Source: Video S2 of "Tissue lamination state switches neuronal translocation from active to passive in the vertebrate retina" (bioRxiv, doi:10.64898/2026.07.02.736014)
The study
The authors film retinal bipolar cells (BCs) in living zebrafish embryos. BCs can be born at the apical surface or below it (subapically), and the authors compare their movements after birth and test the role of microtubules.

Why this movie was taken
It covers subapically born BCs. The caption lists three parts, each with its own colours. Part A (title card seen): control; Tg(vsx1:GFP), cyan, labels BCs; β-actin:mKate2-RAS, magenta, labels cell membranes. Part B: StableMARK-NeonGreen, cyan, labels stable microtubules; vsx1:mKate2-RAS, magenta, labels BCs. Part C: vsx1:GFP-CAAX, cyan, labels BCs; magenta marks cells overexpressing heat-shock-driven Stathmin1-mKate2, which destabilises microtubules. The parts probably play in sequence; which part the last frame belongs to is unsure. Dots mark tracked cells; arrows in A and B concern the apical process. Light sheet imaging (A, C) or spinning disk (B, per methods), every 5 min; clock in hours:minutes. Scale bar 10 µm. Apical is presumably up.

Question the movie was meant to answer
How do subapically born BCs and their apical process behave around division, where are stable microtubules, and does Stathmin overexpression alter cell movement?

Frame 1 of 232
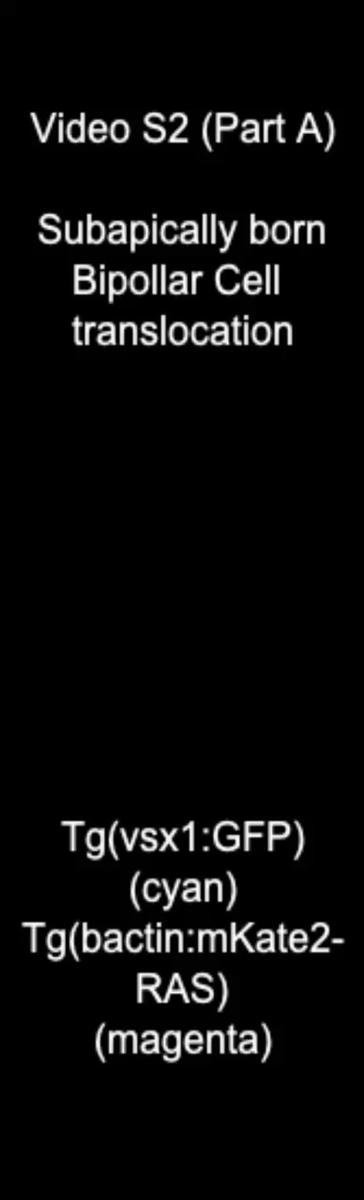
Bipolar cells are the interneurons that will relay photoreceptor signals to ganglion cells, and in the zebrafish embryo they arise within a pseudostratified neuroepithelium whose cells span from apical to basal surface. Work in zebrafish has shown that many come from committed precursors that already express vsx1 and divide once more, either at the apical surface or, as here, below it. A subapical division poses a mechanical problem: the mother may keep a thin apical process while its soma rounds up, and one or both daughters must inherit or regrow that attachment while their somata settle in the forming inner nuclear layer. In other migrating neurons, stable microtubules in such a process can anchor or pull the soma and nucleus, which is probably why the later parts map stable microtubules and then destabilise microtubules with Stathmin1.

Part A, the control, sets the baseline: the vsx1 reporter picks out the bipolar lineage, and membrane-targeted mKate2-RAS outlines it and its neighbours, so rounding, division and the process should be traceable. No cells are visible yet, because this frame is only the title card announcing subapically born bipolar cell translocation; the tissue's starting state, including whether the mother is attached apically, remains unknown.

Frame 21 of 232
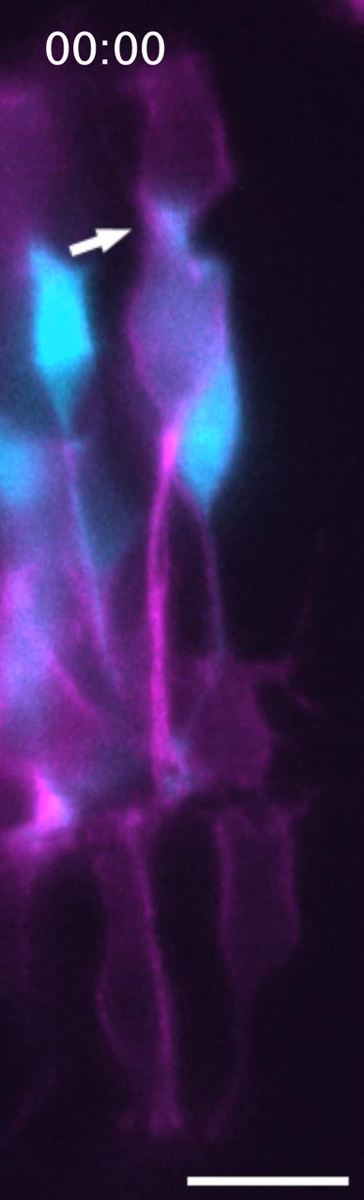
The retina is already partly laminated when the recording starts, so this bipolar-lineage cell is working within a forming layered tissue rather than a uniform neuroepithelium. The arrowed cell, probably the precursor about to be followed, is elongated and not rounded, so it does not look to be in mitosis. Its soma sits beneath a membrane-labelled, vsx1-negative cell, possibly a photoreceptor precursor. It narrows apically into a short vsx1:GFP-positive process, which suggests it still has an apical attachment, although overlap with that upper cell hides whether the process reaches the surface.

A strongly mKate2-RAS-labelled process appears to run about 20 µm from its basal end toward the likely inner plexiform zone, where a vsx1-negative cell with fine branches, probably an amacrine cell, lies. The cell therefore seems tethered in both directions. Its vsx1:GFP is weaker than in its neighbours, perhaps because it switched on the reporter later. No movement can be judged yet.

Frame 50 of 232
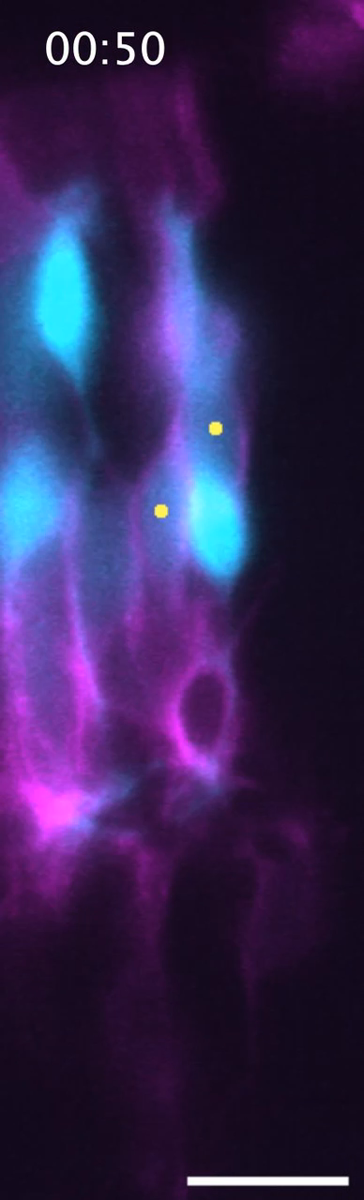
The arrowed cell proves to be the precursor, and it treats its two attachments differently as it divides. At 00:05 its soma has rounded and the vsx1:GFP-positive apical process has narrowed to a thread. By 00:10–00:15 the soma has a smooth, closed apical membrane with only a faint GFP haze above it, so the process has retracted or thinned beyond detection. A membrane-rich patch remains beneath the probable photoreceptor precursor, perhaps a remnant. The membrane-rich basal process persists, so rounding releases the apical side but not the basal one.

By 00:20 two rounded, dimly vsx1-positive daughters lie obliquely, one more basal. From then to 00:50 both shift basally by about 8–9 µm, roughly 0.3 µm/min, keeping their order. The plexiform zone and the bright bipolar cell on the other side move less than 1 µm, so this is not tissue drift. The bright neighbour touching the pair also moves basally, though, so active translocation and crowding or pushing remain possible. From about 00:25 the upper daughter extends a new apical taper toward the photoreceptor layer; the lower daughter's attachment is hidden. The basal process is no longer distinct at 00:50, perhaps because it shortened or left the plane.

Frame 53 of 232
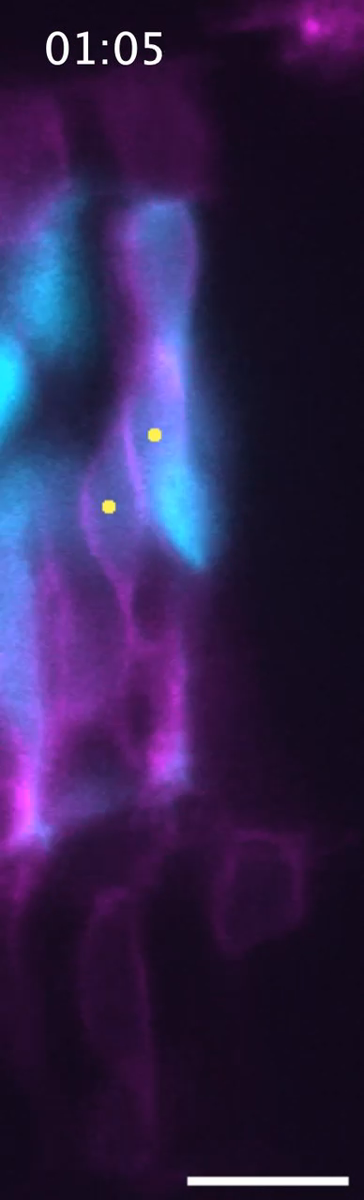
Both daughters have stopped making net basal progress. After the earlier descent of about 8–9 µm, each ends within about 0.5 µm of its 00:50 depth, suggesting a pause or a balance of opposing forces. The lower daughter moves about 3 µm apically by 01:00, narrowing its depth gap with its sister from roughly 5 to 2.5 µm, and then sinks back. That back-and-forth fits passive jostling by neighbours better than steady one-way pulling, though the sideways shift and apparent change of plane at 01:05 make the return less certain.

The daughters stay pressed together along a clear membrane boundary, and the lower one becomes spindle-shaped. It tapers apically along its sister and, at 01:05, basally into a thin membrane-labelled extension. The basal process lost from view at 00:50 may therefore only have left the plane. A vsx1-positive column above the upper daughter still ends beneath the vsx1-negative, probable photoreceptor layer, consistent with an apical process regrown after division, but its broad top could belong to another bipolar cell.

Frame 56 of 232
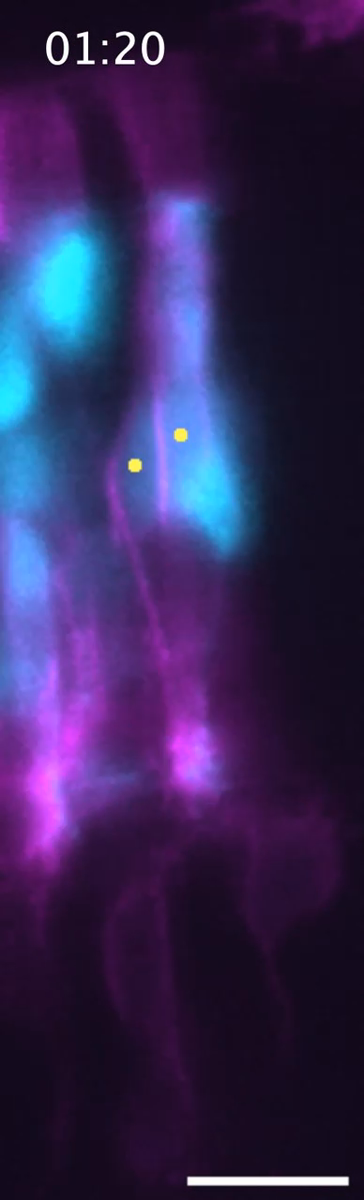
The daughters are rearranging against each other, with no net descent. The lower daughter rises apically about 3 µm by 01:15, then holds near that depth, while its sister, the apical boundary and the plexiform zone barely change depth. Their depth gap shrinks from about 4.5 to 2 µm, and the membrane between them turns from oblique to nearly vertical, so they now lie almost side by side. This second apical excursion strengthens the case for a soma that shifts both ways, probably through jostling or through tension along its processes, over steady basal pulling.

A thin, straight mKate2-RAS-labelled line now runs from the lower daughter toward the plexiform zone, supporting a persistent basal process, although it could partly be the edge of the vsx1-negative material beneath. The vsx1-positive column apical to the upper daughter loses its bulge and looks more continuous with that cell, favouring a re-established apical process. The brighter vsx1:GFP neighbour appears within five minutes, more likely entering the plane than switching on the gene.

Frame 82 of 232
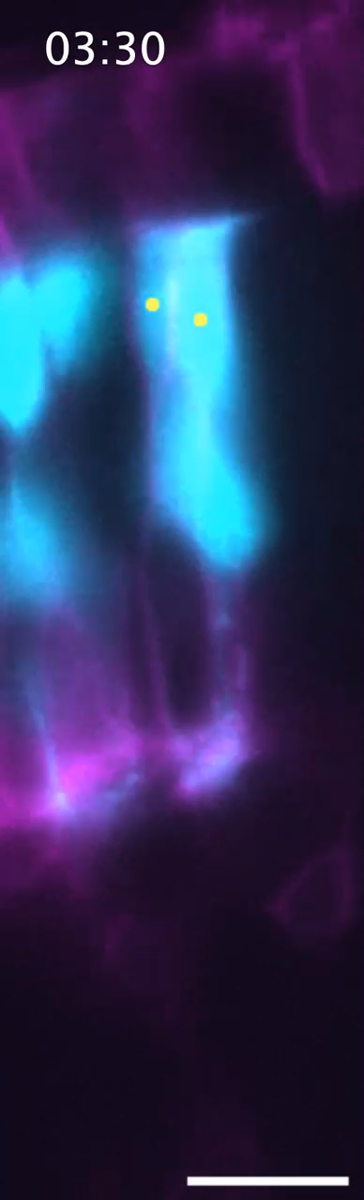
Both daughters now translocate apically, reversing their early descent, but one after the other. From about 01:40 to 02:45 the upper daughter rises about 7 µm (roughly 0.1 µm/min) and then nearly stops. Its sister first slips about 2 µm basally, waits until about 02:25, then climbs about 11 µm, fastest at roughly 0.2 µm/min, ending level with or slightly above it. This sustained climb is more than the jostling I favoured earlier. The staggered timing argues against drift or the pair being carried as a unit, and the plexiform zone stays put.

The brighter vsx1-positive neighbour remains basal as they pass it, so it could be displacing them; pulling along apical processes is equally possible. The column's vsx1-positive apical end broadens and flattens beneath the probable photoreceptor layer, perhaps as early arbors form in the future outer plexiform layer. Thin membrane-labelled processes still reach the inner plexiform zone, though their owners are uncertain. Brighter GFP in the daughters fits continued reporter accumulation.

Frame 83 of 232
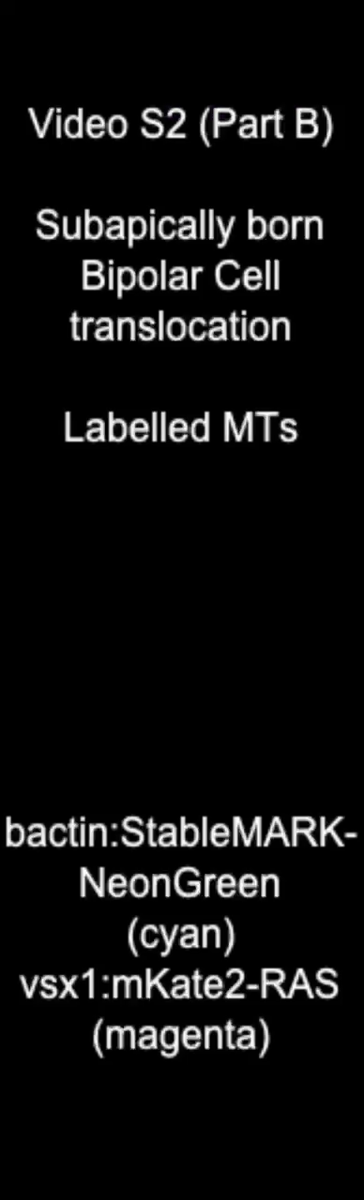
The control record ends with the two daughters side by side, about 1 µm apart in depth and roughly 6 µm below the flat vsx1-positive apical edge. For all their travel, they finish close to where they were born: the daughter that began higher ends about 1.5 µm more basal than at its birth, and its sister about 4 µm more apical. The apical climb thus largely cancelled the early descent for one and outweighed it for the other, and what drove it remains open. Such a returning path is hard to reconcile with steady one-way transport.

Part B now turns to a possible structural basis, stable microtubules, though this title card shows no cells. StableMARK is built on a kinesin-1 motor that grips microtubules without walking and, in other cells, prefers the long-lived ones (PMC9998657). Enrichment in the apical process would fit a stiff tether or track for moving the soma, but would not prove pulling; its absence would weaken that idea without establishing crowding. At high levels the probe can itself stabilise microtubules. Its β-actin promoter should be broadly active, so signal must be matched to vsx1:mKate2-RAS, which now outlines bipolar-lineage membranes rather than all cells.

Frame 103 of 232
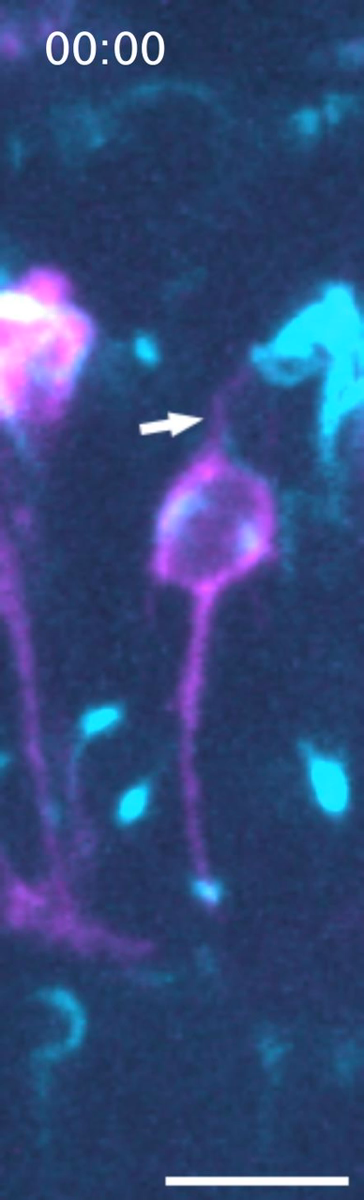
Part B opens on a vsx1-positive cell that is probably a precursor in or near mitosis while still attached on both sides, as in the control. Its soma is round, about 6–7 µm across, yet vsx1:mKate2-RAS traces a thin, faint apical process (arrow) and a straight basal process about 16 µm long. The basal tip nearly reaches the depth where a neighbouring vsx1-positive process spreads sideways, likely the forming inner plexiform layer.

StableMARK does not fill these processes evenly. It forms two patches on opposite sides of the soma and a faint haze where the apical process begins. A bright spot overlaps the basal tip, but it resembles the compact StableMARK-bright, vsx1-negative bodies nearby and may belong to one of those cells. The paired patches could be parts of a spindle, but perinuclear microtubules would look similar; division would settle this. A long stable bundle is not evident in the apical process, though low probe levels could hide one. Its far end meets a StableMARK-bright, vsx1-negative structure, whose signal therefore cannot be assigned to this cell. No movement can be judged yet.

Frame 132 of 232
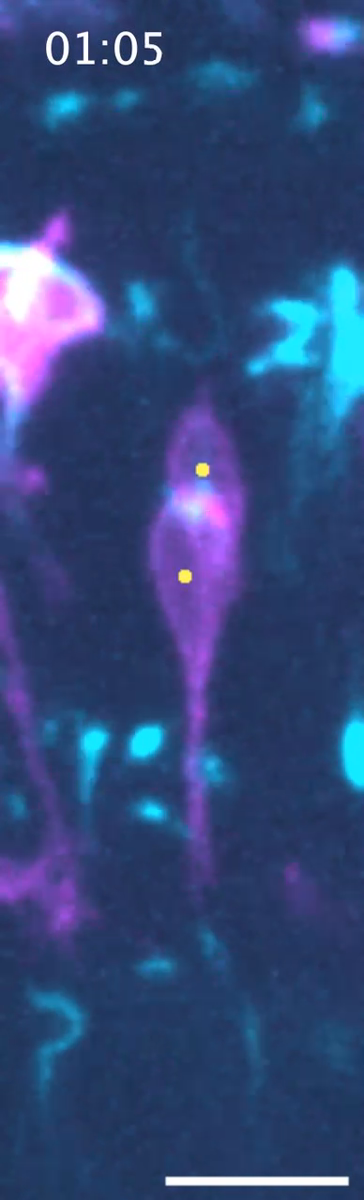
The precursor divides, and each attachment behaves differently. At 00:15 the soma carries two short apical spikes and the basal process is intact. By 00:35 no continuous vsx1-positive apical process is visible, only faint specks, so it has retracted or become too thin to see. The basal process persists but thins into beads, probably as membrane and cytoplasm shift into the rounded soma.

StableMARK flanks a dark, nucleus-like centre at 00:00 but lies inside the soma from 00:10. At 00:15–00:30 it forms two central foci about 3–3.5 µm apart, fitting a spindle; in cultured cells StableMARK marks kinetochore fibres (PMC9998657). Their axis is nearly crosswise at 00:15, oblique by 00:20 and apicobasal by 00:35, so the spindle probably rotates before the chromosomes separate, which would stack the daughters.

By 01:05 the daughters are stacked, their tracked centres 6 µm apart versus 2.5 µm at 00:40. This is mostly separation and elongation, not yet translocation. The lower appears to inherit the basal process, now thick and continuous; the upper regrows an apical taper. StableMARK runs along one flank of the pair at 00:40–00:50, then concentrates at their interface by 01:05, possibly a spindle remnant or midbody, rather than along a clear apical bundle.

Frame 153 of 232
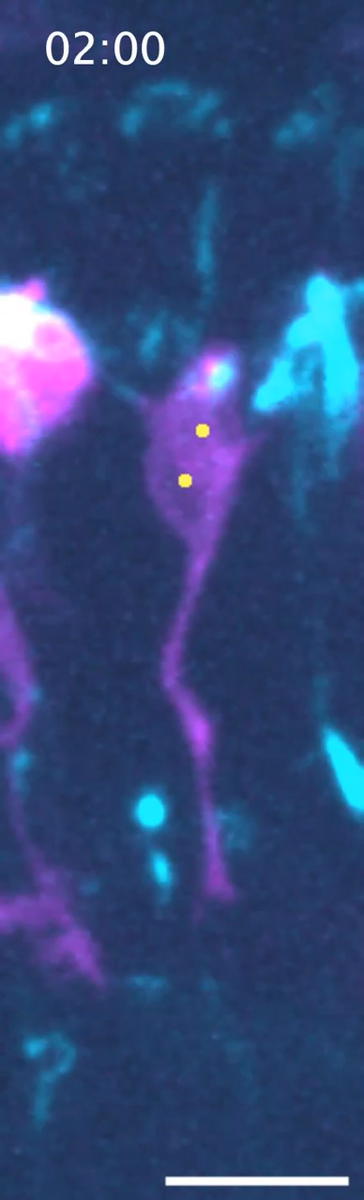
The daughters now translocate apically, and stable microtubules gather at their leading, apical side. The lower daughter climbs about 5 µm by 02:00 (roughly 0.1 µm/min), while the upper gains about 2 µm by 01:35 and then stalls, so their gap halves to under 3 µm and the elongated pair compacts. The bright vsx1-positive neighbour shifts basally, which argues against drift.

StableMARK leaves the daughter interface by 01:20, reaches the base of the upper daughter's apical taper by 01:35 (arrow) and caps its apical end by 02:00. That weakens my midbody reading; an array near the centrosome or Golgi fits better, as vsx1:mKate2-RAS is enriched there too. A StableMARK filament lines up above it toward the apical side, possibly inside a thin apical process, but without clear vsx1 signal its owner is unsure.

The basal tip stays put while its process kinks and swells by 02:00, so it does not look taut. Apical pulling and crowding both remain possible.

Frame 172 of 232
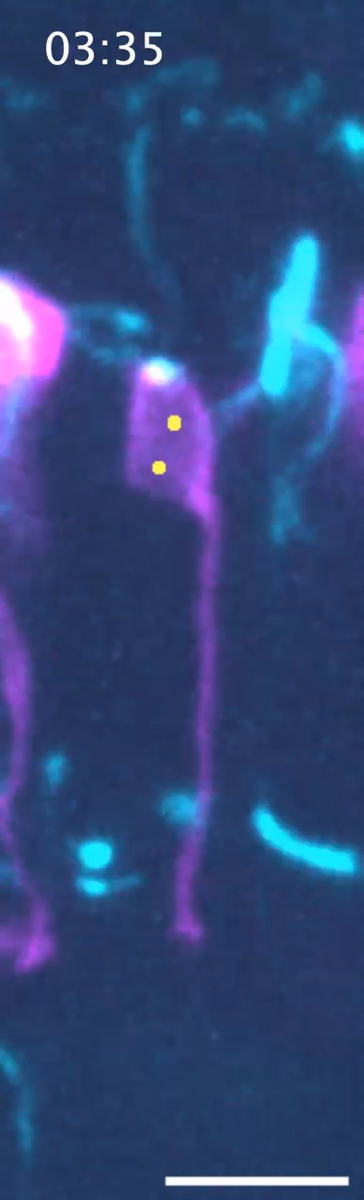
The daughters now move mostly with their surroundings while their shared outline compacts. Both rise about 3 µm by 02:50 (roughly 0.06 µm/min), but the StableMARK-bright neighbour beside their apical end and the filament above them rise by a similar 3–4 µm, while basal neighbours show no consistent rise. The rise is therefore probably the apical part of this tissue shifting rather than a continued climb of their own. They then sink 2–3 µm by 03:35, as the basal tip and basal StableMARK-labelled neighbours descend about 3–5 µm and the apical neighbour hardly moves, so the return also looks like tissue deformation or growth rather than active reversal.

The basal process, kinked at 02:00, lengthens about 4 µm and straightens by 03:35, fitting stretching between diverging apical and basal levels, growth, or both. It carries no continuous StableMARK bundle.

Stable microtubules stay at the apical end through both rise and descent, beside enriched vsx1:mKate2-RAS. This supports a centrosome- or Golgi-associated array, but shows that apical placement alone does not dictate upward movement. The filament above stays roughly aligned with this cap, but a gap remains and no vsx1 signal links them, so a pulling apical process is still unproven.

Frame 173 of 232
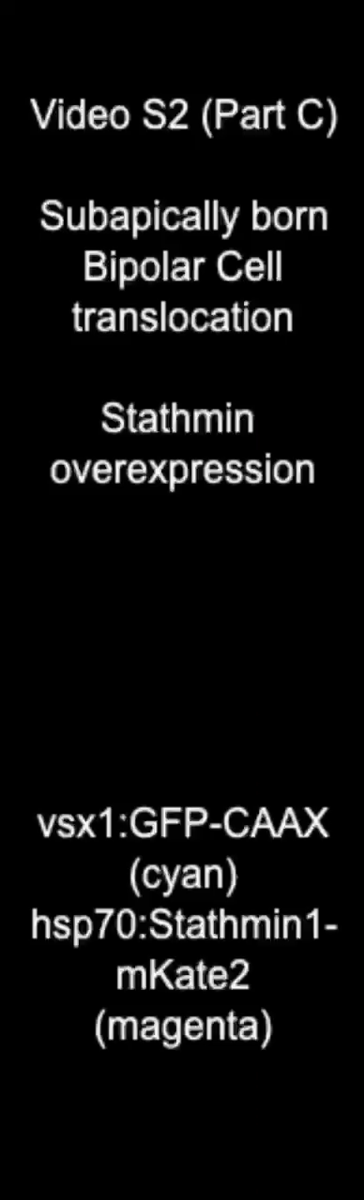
Part B ends with the daughters compact on a long basal process, their StableMARK still capping the apical side. Part C moves from where stable microtubules sit to whether they are needed, but this title card shows no cells, so nothing about movement can be judged yet.

Stathmin1 sequesters tubulin dimers and promotes microtubule catastrophe, so excess should shrink the microtubule array, though long-lived microtubules may partly resist. Mitotic kinases normally inactivate stathmin by phosphorylation; overexpression can overwhelm this and disturb the spindle, so a delayed division would confound any movement defect. Because hsp70 is not lineage-specific, only cells carrying both Stathmin1-mKate2 and vsx1:GFP-CAAX are informative, and expressing neighbours could act indirectly.

If the cell's own microtubules drive the soma, both the early descent of the part A daughters and the apical climbs should weaken; if crowding or tissue movement carries it, both should largely persist. No microtubule marker is listed here, so depolymerisation must be inferred.

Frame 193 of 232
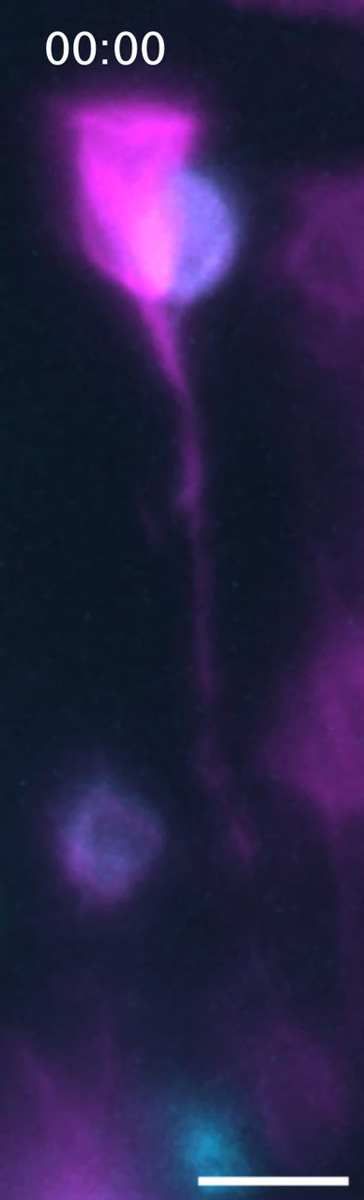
Part C opens with two rounded cells that probably carry both vsx1:GFP-CAAX and Stathmin1-mKate2, making them the informative candidates. One, about 9 µm across, lies against a very strongly Stathmin1-expressing cell; the other, about 7 µm across with a darker, possibly nuclear centre, lies more than 40 µm deeper. The upper one's round shape suggests a precursor in or near mitosis, but Stathmin1 excess could itself round a cell or hold it in mitosis. Which one will be followed is not yet clear.

The brightest Stathmin1 cell still has a broad, flat apical end, probably at the apical surface, and a basal process at least 35 µm long. If that process is its own and not its round neighbour's, high Stathmin1 has not abolished elongated shape. Actin, adhesion or resistant microtubules could preserve it, or depolymerisation may be incomplete. No process is clearly assignable to either round cell, and no movement can be judged yet.

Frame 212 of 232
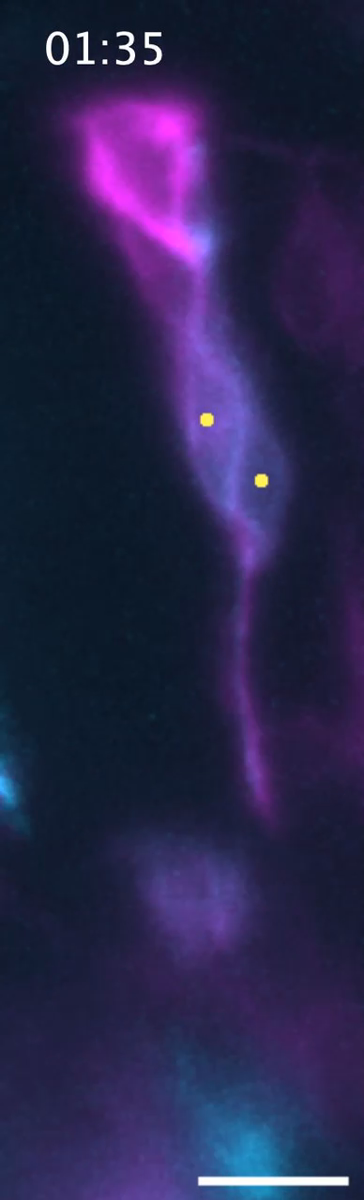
The Stathmin1-expressing precursor divides, then its daughters move basally. The round apical cell has become two cells stacked obliquely by 00:10, so excess Stathmin1 did not block division. They descend about 13–14 µm on average by 00:50 (roughly 0.34 µm/min), pause until 01:05, then gain only 1–2 µm more by 01:35. The apical neighbour stays put, excluding simple drift. Between 01:05 and 01:20 the daughters become side by side; which is which is then uncertain.

The long basal process is probably not theirs at first. Until about 00:25 it is as Stathmin1-rich and vsx1:GFP-CAAX-poor as the brightest neighbour, whose basal end tapers alongside the pair. The GFP share then rises in its upper part by 00:35 and along its whole visible length by about 01:05. The daughters may therefore extend their own process along a neighbour's, although an early process too thin to show cannot be excluded. Above the pair, a tapering vsx1:GFP-CAAX extension suggests an apical process.

Basal movement therefore persists despite Stathmin1, although residual microtubules are possible. No sustained apical climb appears yet, but the control's began only around 01:40, so impairment cannot be judged.

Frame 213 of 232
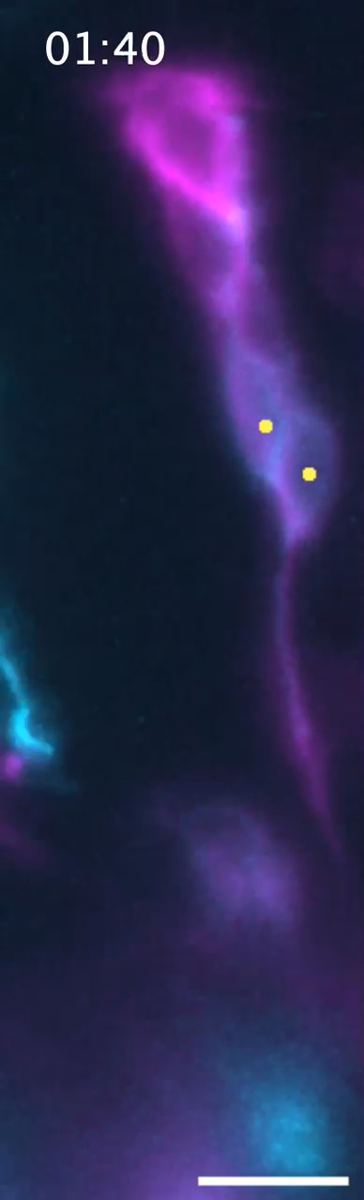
Mostly the whole tissue shifts here, and the two Stathmin1-expressing daughters show no independent apical climb. In five minutes the daughters, their Stathmin1-rich apical neighbour and the deeper cells all move about 3–4 µm sideways together. The apical neighbour and deep cells also rise about 1–2.5 µm, while the daughters' mean depth hardly changes. Relative to these landmarks they have, if anything, slipped basally by about 2 µm, too little to count as active movement over one interval.

Both attachments survive. The vsx1:GFP-CAAX-positive extension still runs from the pair up to the flank of the apical neighbour, which supports a retained apical process. The basal process looks roughly 3 µm longer, through stretching, growth or more of its tip coming into the plane.

In the part A control, apical climbing began around this time, but that was one pair with its own clock, so absence at 01:40 is not yet evidence of impairment.

